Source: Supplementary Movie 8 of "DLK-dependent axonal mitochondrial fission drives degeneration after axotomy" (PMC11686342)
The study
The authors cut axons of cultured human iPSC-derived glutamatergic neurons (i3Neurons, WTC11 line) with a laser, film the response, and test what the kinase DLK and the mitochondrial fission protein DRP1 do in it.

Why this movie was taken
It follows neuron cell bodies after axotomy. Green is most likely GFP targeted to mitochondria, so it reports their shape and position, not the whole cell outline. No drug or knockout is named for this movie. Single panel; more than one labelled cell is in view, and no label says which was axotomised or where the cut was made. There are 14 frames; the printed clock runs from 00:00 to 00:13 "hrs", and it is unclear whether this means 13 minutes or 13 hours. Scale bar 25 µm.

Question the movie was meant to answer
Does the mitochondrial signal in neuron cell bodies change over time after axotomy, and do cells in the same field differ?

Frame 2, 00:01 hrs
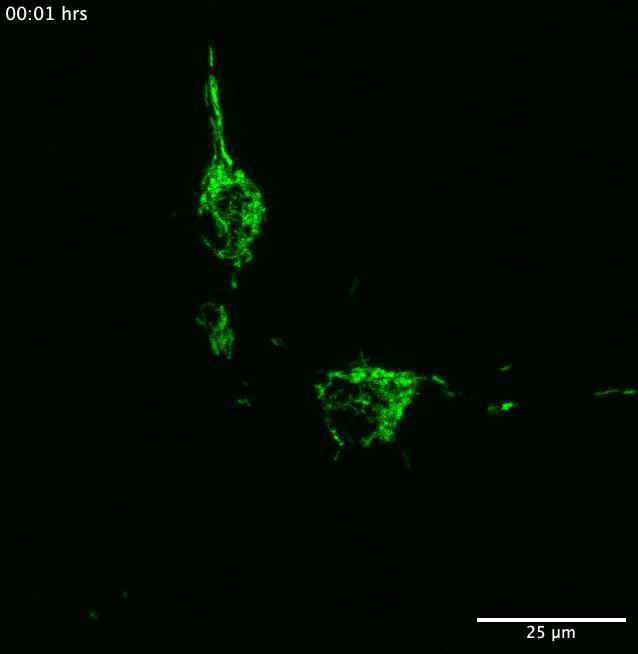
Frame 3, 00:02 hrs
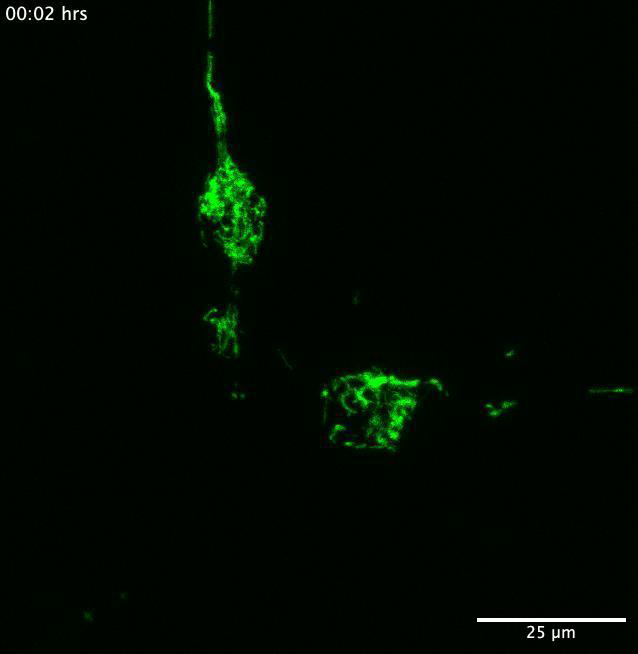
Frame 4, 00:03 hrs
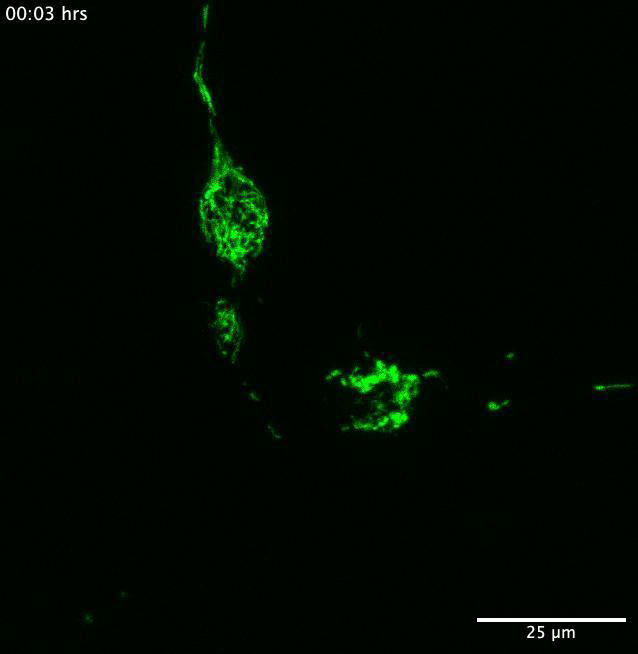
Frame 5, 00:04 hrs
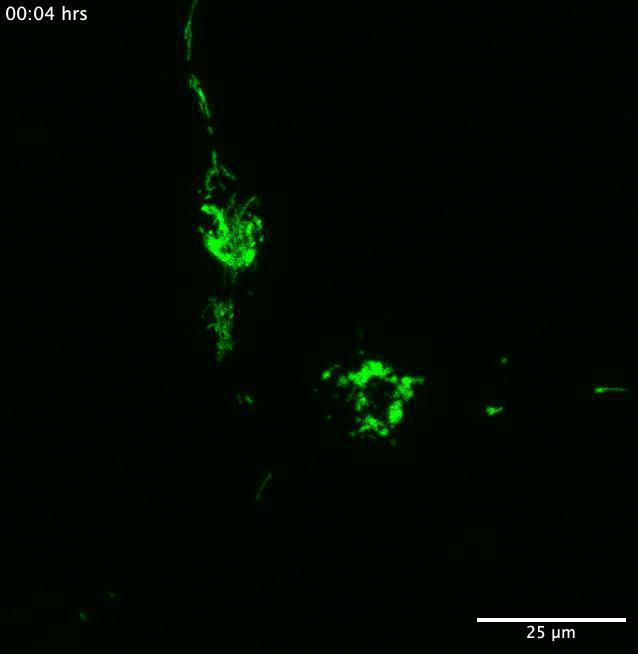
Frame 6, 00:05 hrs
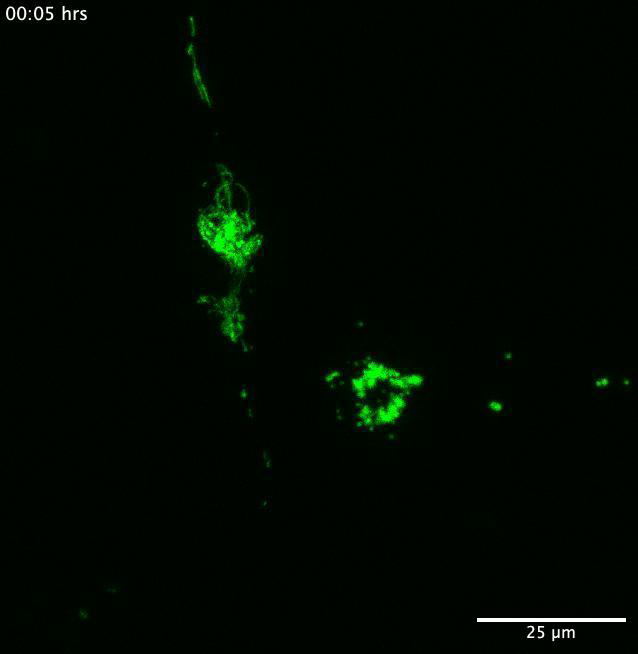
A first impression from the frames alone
Rounding appears to run outward from the soma, not inward from the axon. Seen: somatic tubules have become thick clumps by 00:03. The process mitochondrion nearer the soma is short by 00:03-00:04. The farther one is still a clear rod at 00:03-00:04 and becomes dots only at 00:05. Inference: if this process was the cut axon, a beading wave from the cut should reach the far site first and the soma last. The opposite order suggests either a soma-initiated change (a cell-wide energy, calcium or death programme) or a wave entering through another process. This weakens the summary's idea of a wave arriving along this process. Only two process sites and sparse sampling support it, so confidence is moderate.

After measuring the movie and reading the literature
Cell-body mitochondria clump before a nearby axon mitochondrion splits
In one injured human neuron (1 of 1 seen), mitochondria in the cell body drew together into clumps while a long mitochondrion about 41 µm away in the thickest branch was still a rod, but whether this was the cut branch, and whether the change truly spreads outward, is untested.

Limits first: this is 1 of 1 injured neuron, the cut site and frame interval are not given, and no file shows the cut, the last axon segment and the soma together. Outward spread and its cause are untested.

What is seen is narrower than the first reader's claim. By frames 4-5 the somatic network has drawn into thick clumps, with a 24% fall in mitochondrial area between frames 3 and 4. At that time a mitochondrion about 41 µm away is still a rod, aspect ratio 5.5 then 4.0; it becomes two dots in frame 6, with its summed signal kept. Its soma-facing end swells first.

What is not shown is that somatic mitochondria became round before the far one. A coherence measure stays flat through frame 7 and falls only at frame 8, though it is a weak measure in so crowded a soma. The order between the two axonal sites is also weak: the near site is several pieces and both finish by frames 6-7. The uninjured neuron coarsens too, but later, in frames 9-14, so general stress or imaging may contribute.

Movie 9 is the same field in cytoplasmic red. The right-hand process is the thickest, so probably the axon (inference). It stays continuous to frame 7; the soma ruptures at frame 8. Clumping therefore precedes rupture by 3-4 frames.

Fig. 1n labels this neuron axotomised, and its 12 h panel looks like frame 10, so frames are probably about an hour apart. The paper has fission 500 µm from the cut within an hour, and Movie 6 shows an axon-wide sweep in about 40-50 minutes. A rod lasting to frame 5 is unexpected if this process was cut within 1 mm. But the rod entered the site after frame 1, so an early wave may have passed unseen and been followed by fresh mitochondria.

I favour a late cell-wide death programme that shows first as somatic clumping (about 0.4), with a near-synchronous change close behind (about 0.33). Either fits the paper's statement that somatic fragmentation follows axonal events, and its finding that blocking transcription spares the soma but not the axon. Neither contradicts the early retrograde wave. Somatic gating of axonal death is already discussed in print; the new part is the order in this one cell. More cells, filmed every few minutes with the cut in view, would decide it.

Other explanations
1. Near-synchronous cell-wide change, with apparent order set by mitochondrial size, process calibre and sampling (about 0.33). For: all sites finish in frames 4-7, and somatic coherence falls only at frame 8. Against: the far rod is 38 px long while the soma is plainly clumped.
2. Retrograde wave entering by another process, the right-hand one being uncut or a dendrite (about 0.15). For: no cut marked. Against: the right-hand process is by far the thickest in mApple; no earlier beading was seen by eye in thin branches, but this was not measured.
3. Early wave along this axon missed between frames, its dots later replaced by delivered mitochondria (about 0.1). For: the far rod appears between frames 1 and 2.
4. Artefact of focus, bleaching, saturation or overlap (about 0.02). Against: far signal is conserved; log-scaled measures still separate the neurons in frames 3-7. Overlap remains a limit on dating somatic rounding.

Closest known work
Nearest opened: PMC11686342 (source): same cell, soma fragmentation and retrograde wave. What is left as new is only the order within this one cell: soma clumping before splitting of one far mitochondrion.
PMC9915495 (preprint, opened at passages): same sentence on S8-9.
PMC8209475 (opened at passages): axotomy fragments axonal mitochondria via Drp1, shortest near the cut, longer more proximally at 2 h; soma order not found in those passages.
PMC5015069 (opened at passages): mitochondrial dynamics govern retrograde spread of axonal damage; cites a report that axonal apoptosis is gated by somatic apoptotic signalling; closest idea, no such live order found in those passages.
PMC9307748 (not opened; title only): BCL-XL lessens soma loss but not axonal degeneration. PMC4913268 (abstract opening only): shorter mitochondria in injured motor axons.

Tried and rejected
Skeleton thickness in the soma: rose in both neurons (6.9 to 9.3 px lower, frames 3-4; 6.7 to 10.1 px uninjured, frames 4-5), non-specific. Coherence on log images: did not detect early somatic rounding and did not separate the neurons. Linear autocorrelation: separates the neurons in frames 3-7 but not late. mApple intensity along the process: broad decline, contaminated at mitochondria, no direction. Near-versus-far aspect ratio: not comparable, near site is several pieces. Reading the clock as 13 minutes: disfavoured by Fig. 1n.

